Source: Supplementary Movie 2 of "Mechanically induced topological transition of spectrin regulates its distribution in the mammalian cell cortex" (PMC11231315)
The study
The authors examine how spectrin, a protein meshwork under the plasma membrane, is organised in mouse embryonic fibroblasts, and how it relates to actin and myosin.

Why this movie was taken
To follow spectrin and actin in living fibroblasts under drugs acting on the cytoskeleton: jasplakinolide (100 nM, inhibits actin turnover) and blebbistatin (10 µM, inhibits myosin II). Cells transiently express GFP-βII-spectrin (green) and RFP-actin (magenta), imaged by TIRF microscopy, which shows the layer next to the glass. Top row: merge, spectrin, actin; bottom row: zooms of the white box. The first and last frames appear to show different cells, so the file probably joins separate clips; which drug belongs to which clip, whether an untreated clip is included, and when drug was added are not certain from these frames. The printed clock reads 0 min in the first frame and 175 min in the last, and may restart between clips. Scale bar 20 µm.

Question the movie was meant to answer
Do cell shape and the distribution of spectrin and actin change under each drug, and if so, how?

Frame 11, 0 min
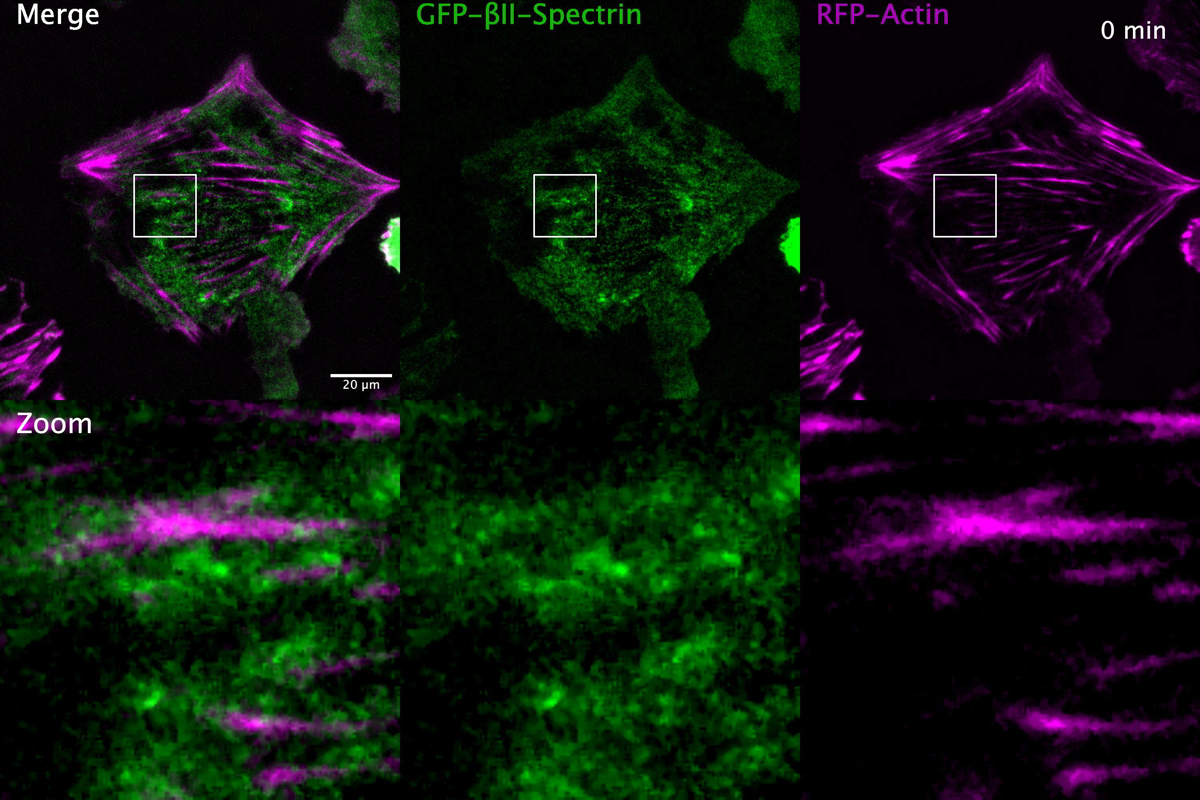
This fibroblast's cortex combines two actin-based systems. In the stress fibres, myosin II pulls on actin bundles that are usually anchored to the substrate through focal adhesions. Under the membrane, tetramers of αII- and βII-spectrin crosslink short actin filaments and attach to lipids and, through ankyrin, to membrane proteins, giving an elastic meshwork. In other work on these fibroblasts the mesh fills the spaces between long actin cables and condenses as actomyosin remodels (PMC7547731). The title card before this clip names jasplakinolide, which stabilises filaments and blocks their recycling while leaving myosin II able to pull.

At 0 min the cell is spread and appears to be under tension. Thick actin bundles run along its straight to slightly inward-curved upper edges and converge at pointed corners, as expected where contractile cables pull on strong adhesions, although no adhesion marker is imaged. Thinner, roughly parallel fibres cross the ventral surface. βII-spectrin forms a patchy meshwork that largely fills the spaces between fibres. In the zoom its dense clusters flank the actin bundles, with only partial overlap, so the two systems seem to divide up the cortex. Some spectrin-poor areas also lack bundles; there the mesh may be sparse, or the membrane may lie too far from the glass for TIRF. The drug's time of addition is not marked, so this frame may be untreated or just treated.

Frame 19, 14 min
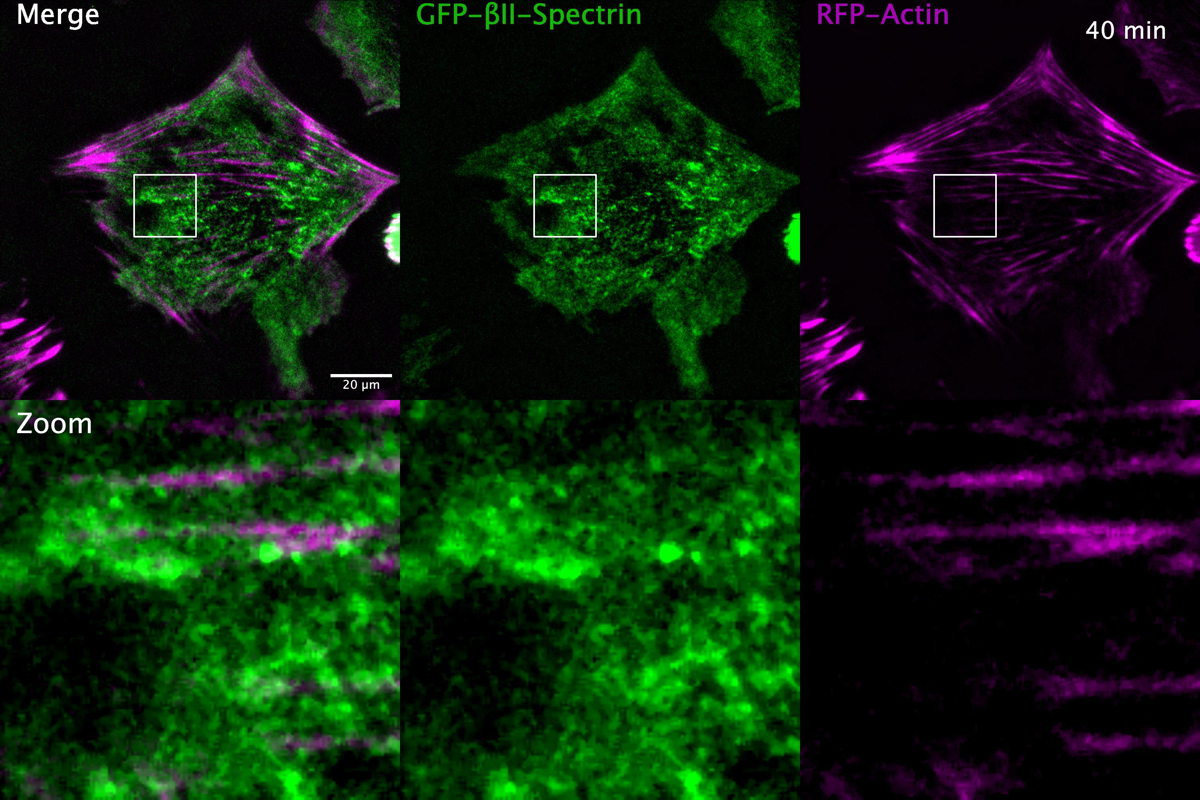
By 40 min on the printed clock, the fibroblast has rebuilt its ventral cortex and lost a stretch of protruding margin while keeping its tensed shape: the pointed corners, inward-curved edges and heavy peripheral bundles all persist. The thin lamella below the left corner still ruffles during the first 20 min, then draws back by 35-40 min, and actin starts to gather into a bundled rim there. In the zoom, the thick actin bundle splits by about 20 min into two longer, separate fibres, and the lower fibres weaken. Ruffling and fibre remodelling need filament recycling, so jasplakinolide's block is incomplete here, or the drug has only recently been added; the rim is probably pulled in by myosin, which this drug leaves active.

βII-spectrin signal in the cell rises by about half while total actin hardly changes. Similar fibroblasts gained about 20% ventral spectrin signal within 5 min of jasplakinolide (PMC7547731), so recruitment to the ventral cortex is possible; neighbouring cells also brighten while the cell-free background changes little, which fits a drug effect on all cells but also a shift in focus. The mesh grows more uneven in the zoom, with bright clusters beside the remaining fibres and a more sharply defined area poor in both spectrin and actin, through local condensation or membrane lifting out of the TIRF layer.

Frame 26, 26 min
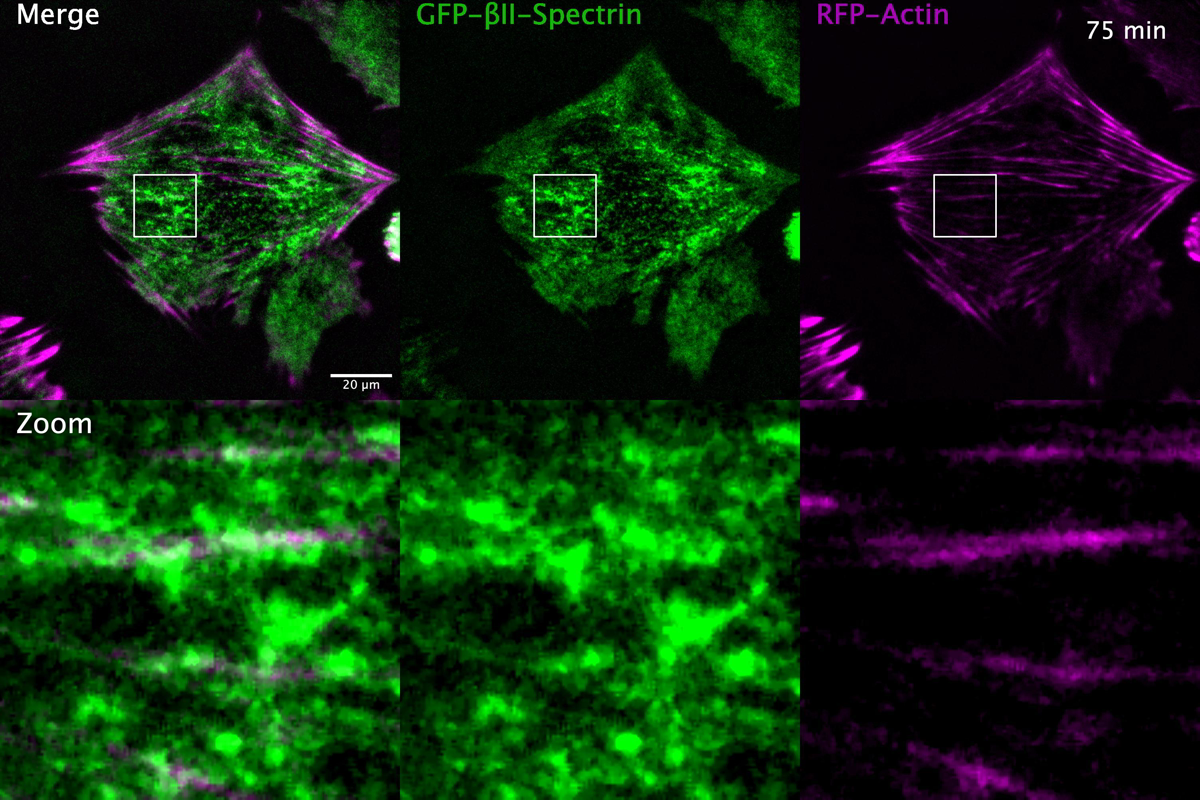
The fibroblast keeps reorganising its cortex under maintained tension. Its pointed corners and inward-curved edges persist to 75 min on the printed clock, as expected while jasplakinolide leaves myosin II able to pull. The left margin that withdrew earlier now gathers into an actin-rich rim from about 50 min, with thin fibres radiating inward from it, probably a contractile edge anchored at a few points. The heavy bundle at the left corner keeps its dense core. In the zoom, the lower fibres reach further into the formerly empty area from about 60 min, and the neighbouring cell broadens its narrow tail and opens a gap between the two cells. Filaments are therefore still being assembled, moved or exchanged, so any block of actin turnover is incomplete at this stage.

βII-spectrin refills the spectrin-poor area in the lower part of the zoom, so that gap was reversible. Because a little actin returns there too, the membrane may have settled back against the glass, or new fibres may have brought cortex with them. Elsewhere in the zoom, the mesh gathers into fewer, denser clusters separated by sparse areas, most clearly from 65 min. Fibre rearrangement and contraction probably gather it locally; some clusters now overlap fibres, so the separation is not strict.

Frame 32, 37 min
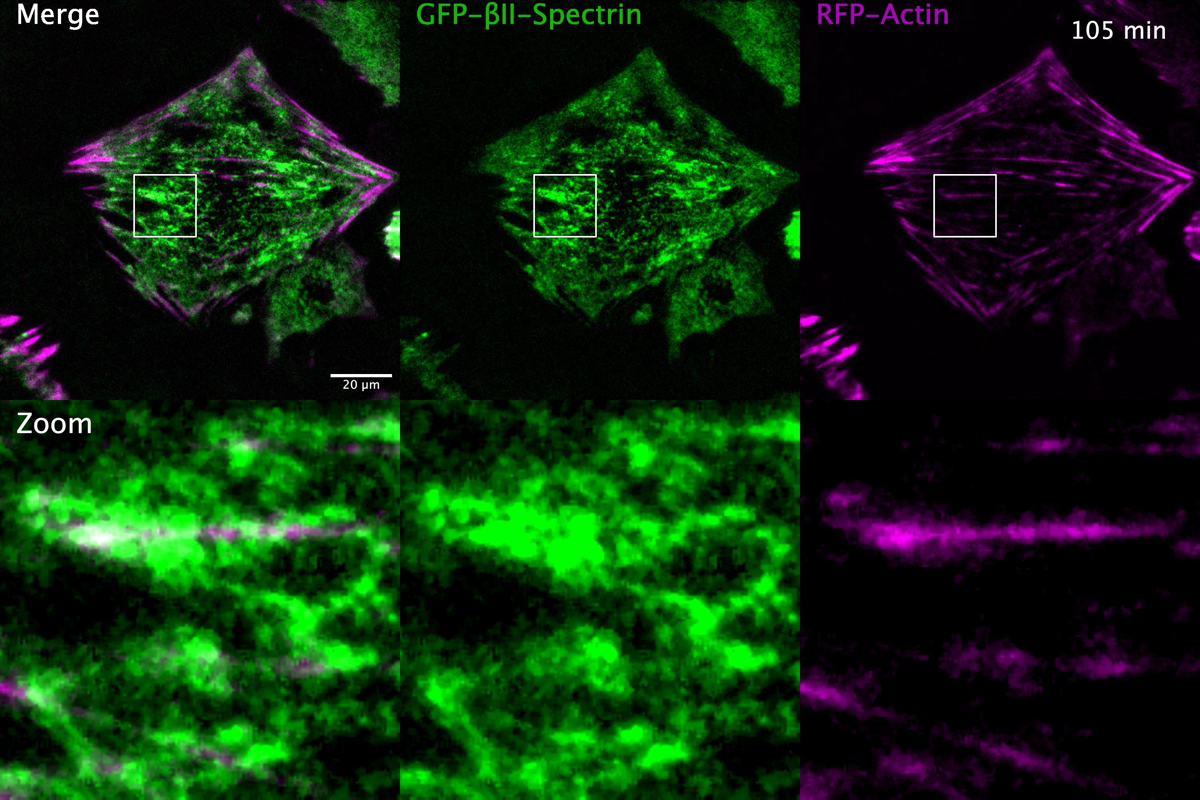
The fibroblast's contractile system is now drawing in the weaker parts of its margin while its main anchors hold. By 105 min on the printed clock, the rounded lower-left edge has become a ragged border with actin spikes between retracted stretches, and the lower end has narrowed to a point. The pointed side and upper corners stay put. Myosin II pulling probably outpaces protrusion there, as expected if jasplakinolide limits the supply of recycled actin for new lamella. Total RFP-actin, steady until about 85 min, begins to fall; it falls in the other cells too, so imaging may contribute. The neighbouring cell also withdraws its tail and opens a round spectrin-poor area, perhaps where its membrane lifts from the glass.

In the zoom, βII-spectrin gathers along the main actin fibre from about 85 min and merges into one dense cluster, while the mesh below it empties. The fibre thickens at the same end, and the upper and lower fibres break into short patches. Local contraction probably compacts cortex and actin together, though membrane folding could contribute. The strong overlap further weakens the early idea that the two systems divide up the cortex.

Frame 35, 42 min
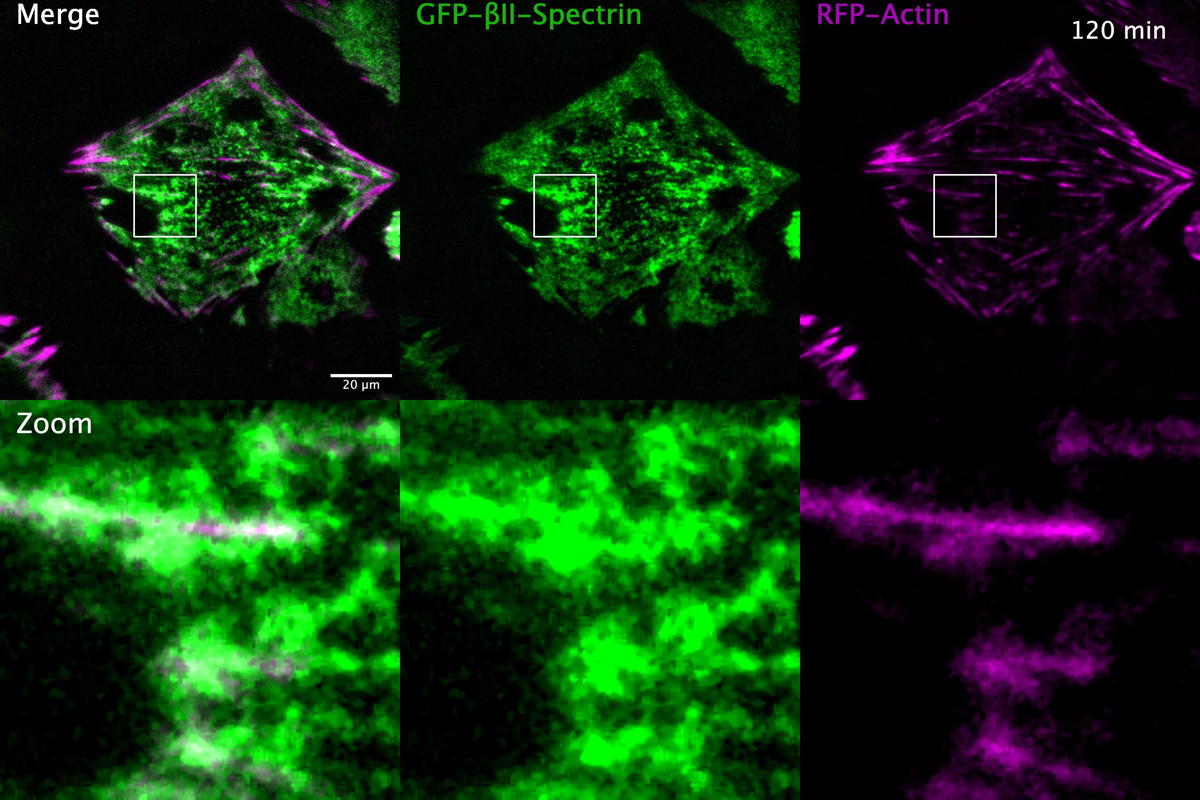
The fibroblast's cortex now tears or peels away in places while its main anchors keep holding. Between 105 and 110 min on the printed clock, the slanting strand of actin and βII-spectrin at the zoom's lower left disappears and a sharply bounded gap of at least 50 µm² opens behind the ragged margin; it then grows only slowly, to about 65 µm² by 120 min. That fast-then-slow course suggests release of stored tension, probably after a fibre or adhesion gave way. βII-spectrin and actin pile up together along the border, as recoil and compaction would produce, while the main fibre shortens from its inner end.

Other weak spots open over the same minutes: a spectrin-poor patch near the upper corner becomes a rounded, sharp-edged gap by 110 min, and a small gap near the right-hand corner, already present at 105 min, widens by 120 min. Many ventral fibres break into shorter pieces. The membrane may be lifting out of the TIRF layer there, or the thin cell sheet may be opening; these frames cannot separate the two. Contraction that persists while fibres fail to rebuild is what blocked filament recycling would be expected to cause, but nothing here reports tension or turnover directly.

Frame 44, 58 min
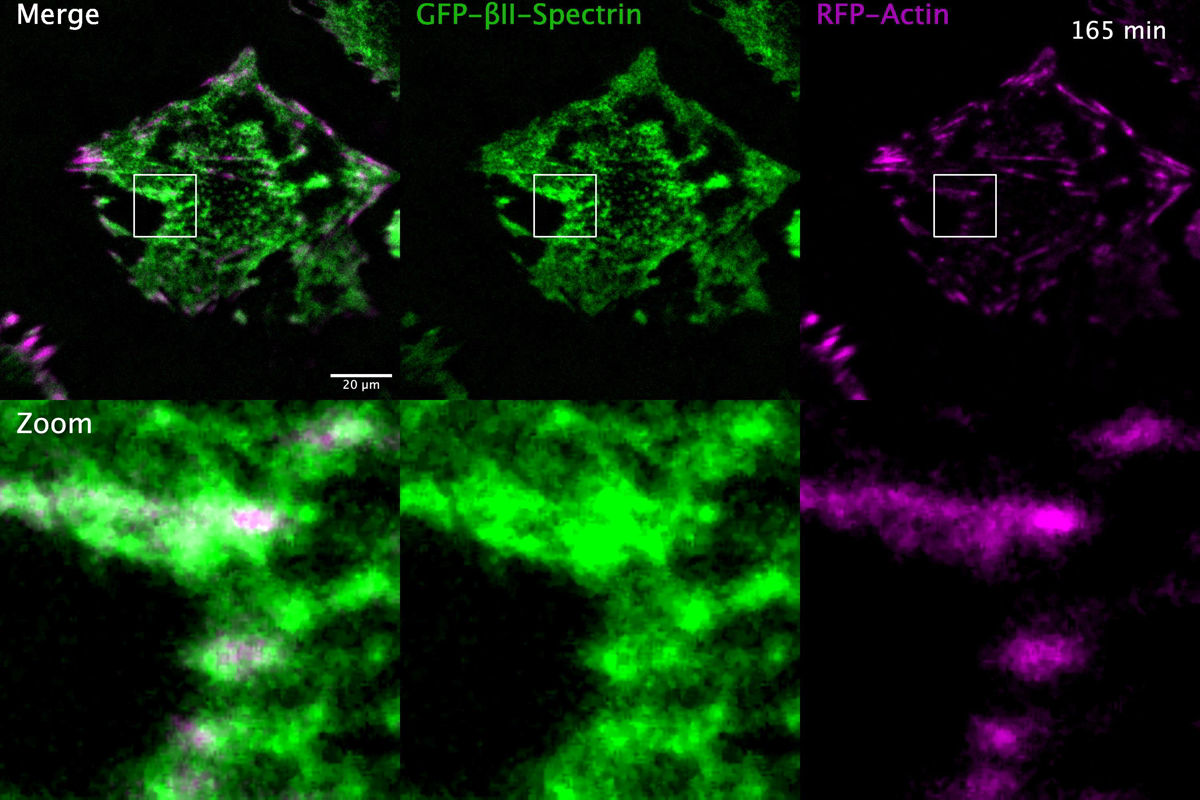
The fibroblast's contractile network is breaking down into isolated actin remnants and the cortex is coming to a near standstill, while the adherent corners still hold the outline. By 165 min on the printed clock, the long edge bundles have become short bars and spots. In the zoom, the main fibre's dense part shrinks to a spot near its inner end and its remainder turns diffuse, while the lower patches condense into foci. From about 135 min, successive views of both actin and βII-spectrin become much more alike than before, so rearrangement slows across the cell. In a companion movie with no drug named, a fibroblast keeps remodelling its fibres and lamellae for over four hours, and jasplakinolide reduces the mobile fraction of βII-spectrin in these cells (PMC7547731), so the standstill probably reflects stabilised filaments. Actin dims in every cell in view, so part of the loss may be imaging, but bleaching would not gather filaments into foci; local contraction of poorly recycled filaments is a likely cause.

βII-spectrin remains continuous across much of the ventral cortex, but the gaps near the right and upper corners widen and the zoom gap grows to about 100 µm², with spectrin dense along their borders. At the cell centre it resolves into separate puncta, while the lower region looks more even. Spectrin overlaps the surviving actin more than before, yet also covers large areas without bundles, so compaction beside actin and spreading elsewhere occur together.

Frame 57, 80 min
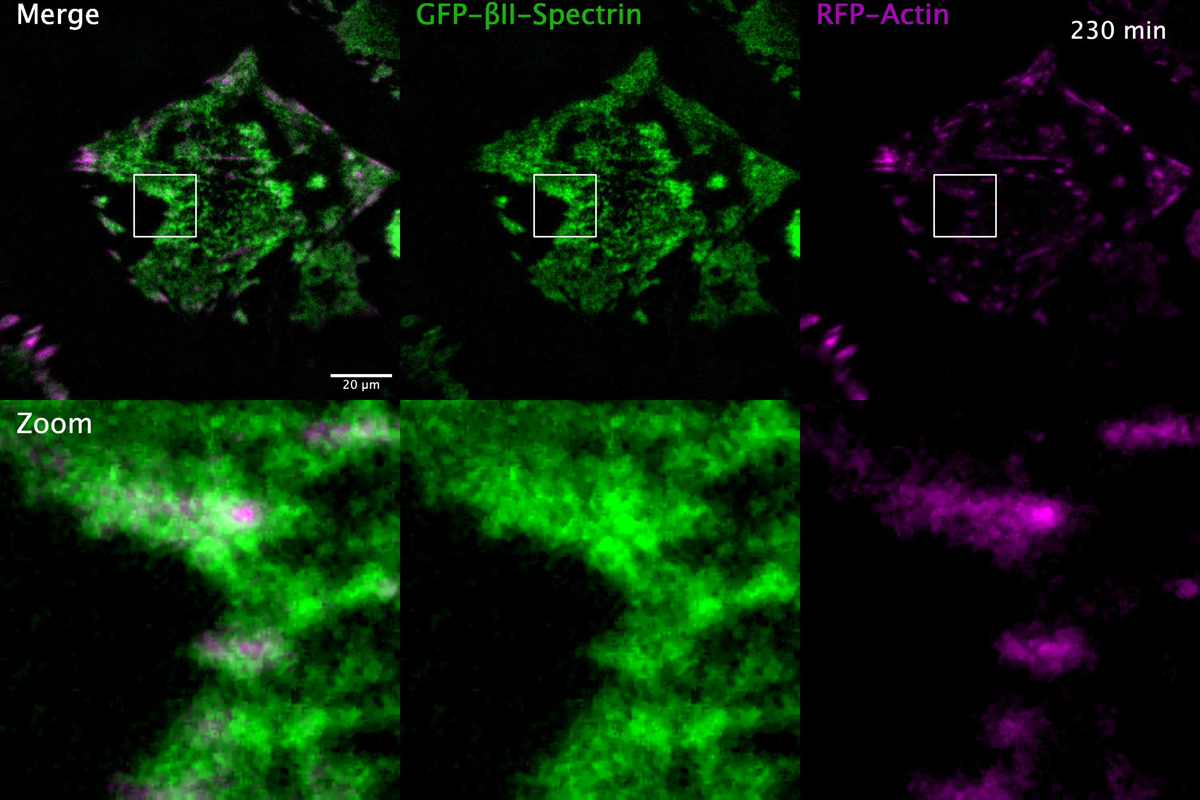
The fibroblast has passed from active tearing into slow erosion: what remains of its cortex is nearly immobile. Between 165 and 230 min on the printed clock, the corners and overall outline hold, and the compact actin foci in the zoom barely move. Such long-lived, stationary remnants fit filaments that jasplakinolide has stabilised and that are poorly recycled. Whether the outline is still held by myosin pulling or only by residual adhesion cannot be told here.

The main fibre's outer stretch gradually fades to less than half its brightness while its inner focus persists. βII-spectrin thins along the same stretch, and the gap border creeps up toward it, adding about 20 µm² over 65 min, so mesh and actin withdraw together there. Spectrin-rich islands beyond the gap shrink, and the neighbouring cell becomes smaller and more ragged, suggesting slow loss of substrate contact.

In the zoom, βII-spectrin's dense clusters soften a little against the surrounding mesh, but outside the gaps the unevenness of spectrin across the whole cell hardly changes. Any relaxation of compaction is therefore local, and both markers dim broadly, so bleaching could account for part of it.

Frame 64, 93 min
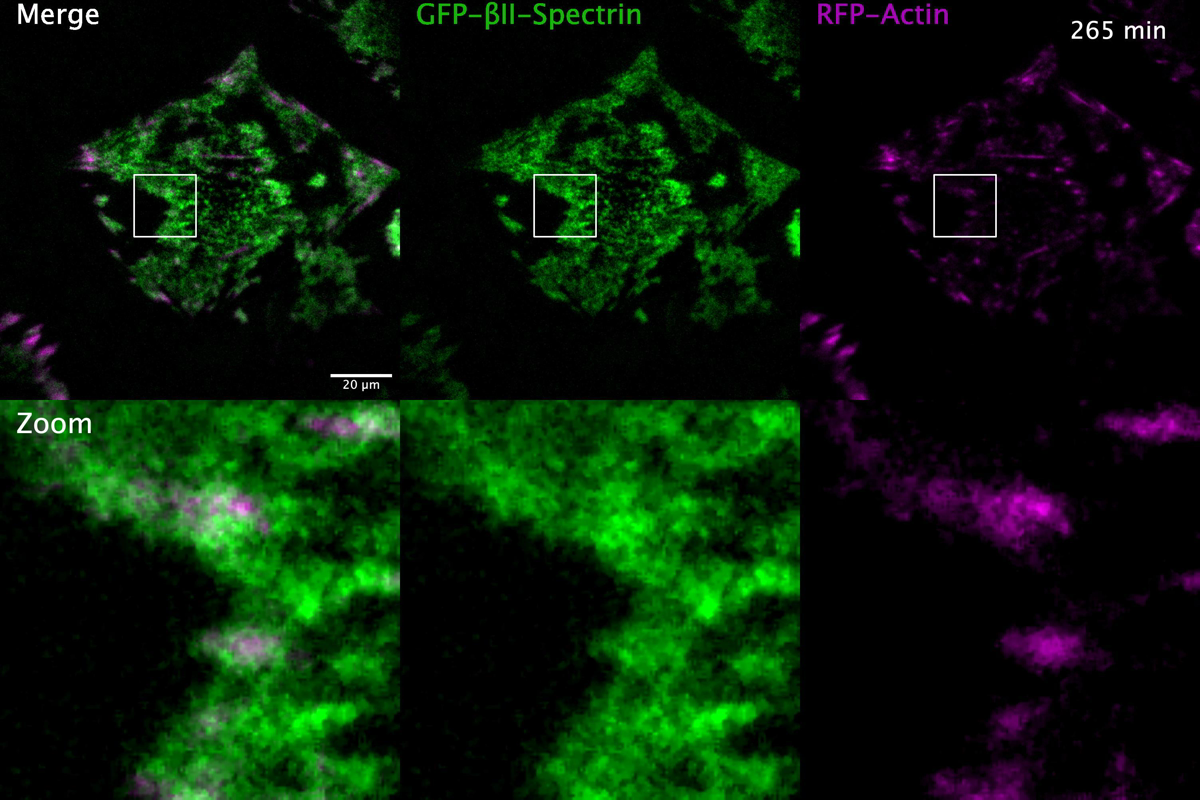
The fibroblast stays in the slow-erosion phase: between 230 and 265 min on the printed clock its outline, corners and nearly all the actin remnants hold position. With nothing rebuilt over 35 min, the remaining cortex is probably held by adhesion and by long-lived filaments, as jasplakinolide would leave.

The main change is a gradual loss of actin at former contractile anchor points. The dense focus at the left corner dims by about a quarter, and the main fibre's inner focus in the zoom loses its sharp core and spreads into a broader patch. Actin foci in the cell at the lower left and elsewhere in this cell lose only about half as much, so bleaching alone is a weaker explanation; filaments at these points are probably loosening or slowly disassembling.

βII-spectrin thins further along the fibre's outer stretch as the gap border edges inward. Its dense strands farther inside persist where little actin is detectable, so the mesh can outlast bundles locally, even though over the whole cell spectrin is still densest near the brightest remaining actin.

